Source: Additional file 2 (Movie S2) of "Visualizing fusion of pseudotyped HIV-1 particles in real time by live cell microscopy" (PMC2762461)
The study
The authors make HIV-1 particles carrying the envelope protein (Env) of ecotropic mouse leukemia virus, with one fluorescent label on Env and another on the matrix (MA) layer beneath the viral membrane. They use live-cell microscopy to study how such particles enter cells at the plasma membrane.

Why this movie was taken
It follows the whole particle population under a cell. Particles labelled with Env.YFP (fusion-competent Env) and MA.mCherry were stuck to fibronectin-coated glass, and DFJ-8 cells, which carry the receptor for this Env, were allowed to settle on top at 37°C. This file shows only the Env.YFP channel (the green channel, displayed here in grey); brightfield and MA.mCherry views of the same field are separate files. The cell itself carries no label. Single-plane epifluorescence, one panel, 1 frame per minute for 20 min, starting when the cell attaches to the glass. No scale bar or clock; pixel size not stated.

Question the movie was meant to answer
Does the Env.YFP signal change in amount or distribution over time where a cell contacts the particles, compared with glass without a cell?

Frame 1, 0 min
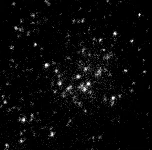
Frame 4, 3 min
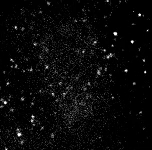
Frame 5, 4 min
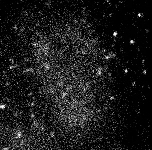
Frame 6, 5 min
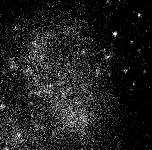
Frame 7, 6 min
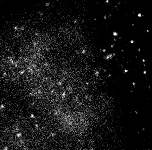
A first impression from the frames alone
Env spots start out enriched under the cell; some may be at a different height from the glass particles. Seen: at 0 min bright spots are denser under the rounded cell than on neighbouring glass, and much of this excess is gone by 1 to 2 min while glass spots sharpen. One spot near the lower right edge is bright at 0 min, absent at 1 to 3 min, and a spot appears again at about the same place at 4 min, when glass particles are blurred. Known: particles bound at random to fibronectin should not anticipate where a cell lands. Inference: some early spots may be particles or vesicles already captured by the cell, slightly above the glass, and drop out as focus moves to the glass. This would be rapid receptor-mediated capture, and it would inflate the early fusion count. MA remaining at most of the scored dual-label sites argues that it does not explain all the loss.

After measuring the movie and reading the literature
Early viral Env patch fades beneath landing cell
As one cell lands, viral envelope spots are about two to three times denser in a patch beneath it than toward the edges of the field and the excess is gone within two minutes; some of this loss looks like the fusion the authors report, but for nearly half of the lost spots the movie cannot tell fusion from movement or loss of focus.

Two decisive tests could not be run: there is no image before landing and no z-stack, and no fusion-defective or receptor-negative movie was supplied. Everything below rests on one cell.

The reader saw Env spots crowded under the newly attached cell, and the crowd thinning within two minutes. After scaling to stable glass particles this is real but marginal: 16 spots in the patch against 31 in the larger comparison area, a density ratio of 2.5 at 0 min, 1.3 at 1 min and 0.9 at 2 min. Because the patch was picked by eye, I searched the whole field for its densest disc: p is 0.02-0.03 at 0 min and not significant later. The excess survives among bright spots, so cell haze does not explain it. MA is also somewhat denser there throughout, but less so than Env.

The edge spot dims almost to nothing at 2 min and partly returns at 4 min, but it is visible at 1 and 3 min, so it is not absent throughout.

Are early spots captured material above the glass? A particle leaving focus should lose both colours; fusion should lose Env and may leave MA. Of 26 Env spots under the cell, 18 lose over half their signal by 2 min. MA stays at 10 of these 18 sites, or 6 with a stricter window, where chance gives 4.7 or 2.2. Env loss with MA kept is therefore above chance, as the authors report, but it is shown for only about four or five losses. The other losses are undecided: 8 of 18 have no kept MA. Surviving spots keep MA as often (4 of 8), so MA retention does not single out lost spots.

Focus evidence is mixed. MA spots under the cell are as sharp as on glass at 0 min but wider later; Env spots are wider from the start, which height, overlap or haze could all cause. MA spots under the cell move more in the first minute than those on right-hand glass, 0.80 against 0.24 px, although large jumps are as frequent elsewhere. Lost spots do not return specifically when focus slips.

The paper already reports the Env loss, moving particles and the warning that joint colour loss may be focus loss. Its Figure 4E is normalised at 0 min and so hides a starting excess; its 0-min stills show no obvious patch. The other movies cannot test it, and searches found no closer account.

Conclusion: a marginal early excess. Fusion explains part of its loss; capture or pulling by the cell remains possible for a minority, untested.

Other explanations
1. Cell capture, with some early spots above the glass and lost from focus (the reader's idea): about 0.25 for a minority of spots, under 0.1 for most. For: wider Env spots; 8 of 18 losses without kept MA; MA steps between 0 and 1 min of 0.80 px (29 spots) vs 0.24 px on right-hand glass (15 spots), though the share moving over 1.5 px is 24% vs 13%, and 31% elsewhere. The patch of Env is denser than that of MA. Against: MA width equal at 0 min; kept MA above chance; little glass focus change over 0-2 min. Lost spots keep a signal above random in most later frames, not only the blurred ones, so this does not show focus-linked return.
2. Lateral shift or rolling by the settling cell, so that a spot leaves the measured window: about 0.15 as a main cause; small MA shifts support it.
3. Chance clustering as the source of the starting excess: about 0.5, compatible with the best explanation (scan p 0.02-0.03). Haze plus clipped black adds little: I first favoured it, but the ratio does not fall at high thresholds.
4. Env-only vesicles on the cell: about 0.05; 5 of 26 spots under the cell and 8 of 39 outside lack MA.
5. Bleaching as main cause: rejected; median Env at 2 min is 0.92 of start on right-hand glass (9 spots), 0.30 under the cell (26), but 0.55 elsewhere (30), where other cells or lamellae intrude.

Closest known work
PMC2762461 (opened, source) is nearest: same Env loss with MA kept, particle motion and focus-loss caveat; it does not describe the 0-min patch. PMC3495412 (passages opened): dual-colour foamy virus, Gag-Env colocalisation drops within 30 min on cells; virus is added to cells, so no landing. PMC4749635 (passages opened): HIV pseudoviruses on cells and coverslips; internalisation or detachment within an hour on HeLa-derived cells and about 1% spontaneous content loss on glass; no landing patch. PMC5691206 (search abstract only, not opened): cells clear microparticles from a substrate, a related idea without virus. Left as new: only the marginal patch in one cell.

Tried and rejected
Stage drift: 0 px in Env over the first minutes, about 1 px late. Large focus change over 0-2 min. Bleaching. Env-only vesicles. Higher share of MA spots carrying Env under the cell: 41% vs 30%, p=0.28, not shown. Haze lifting dim spots: not supported at high thresholds. Edge spot matched to bright MA at (118,99): about 5 px away, not taken as the same particle. Counts at a fixed display threshold dropped, because noise peaks dominate from 4 min. My first claim that MA retention settles most losses was withdrawn after the chance control.

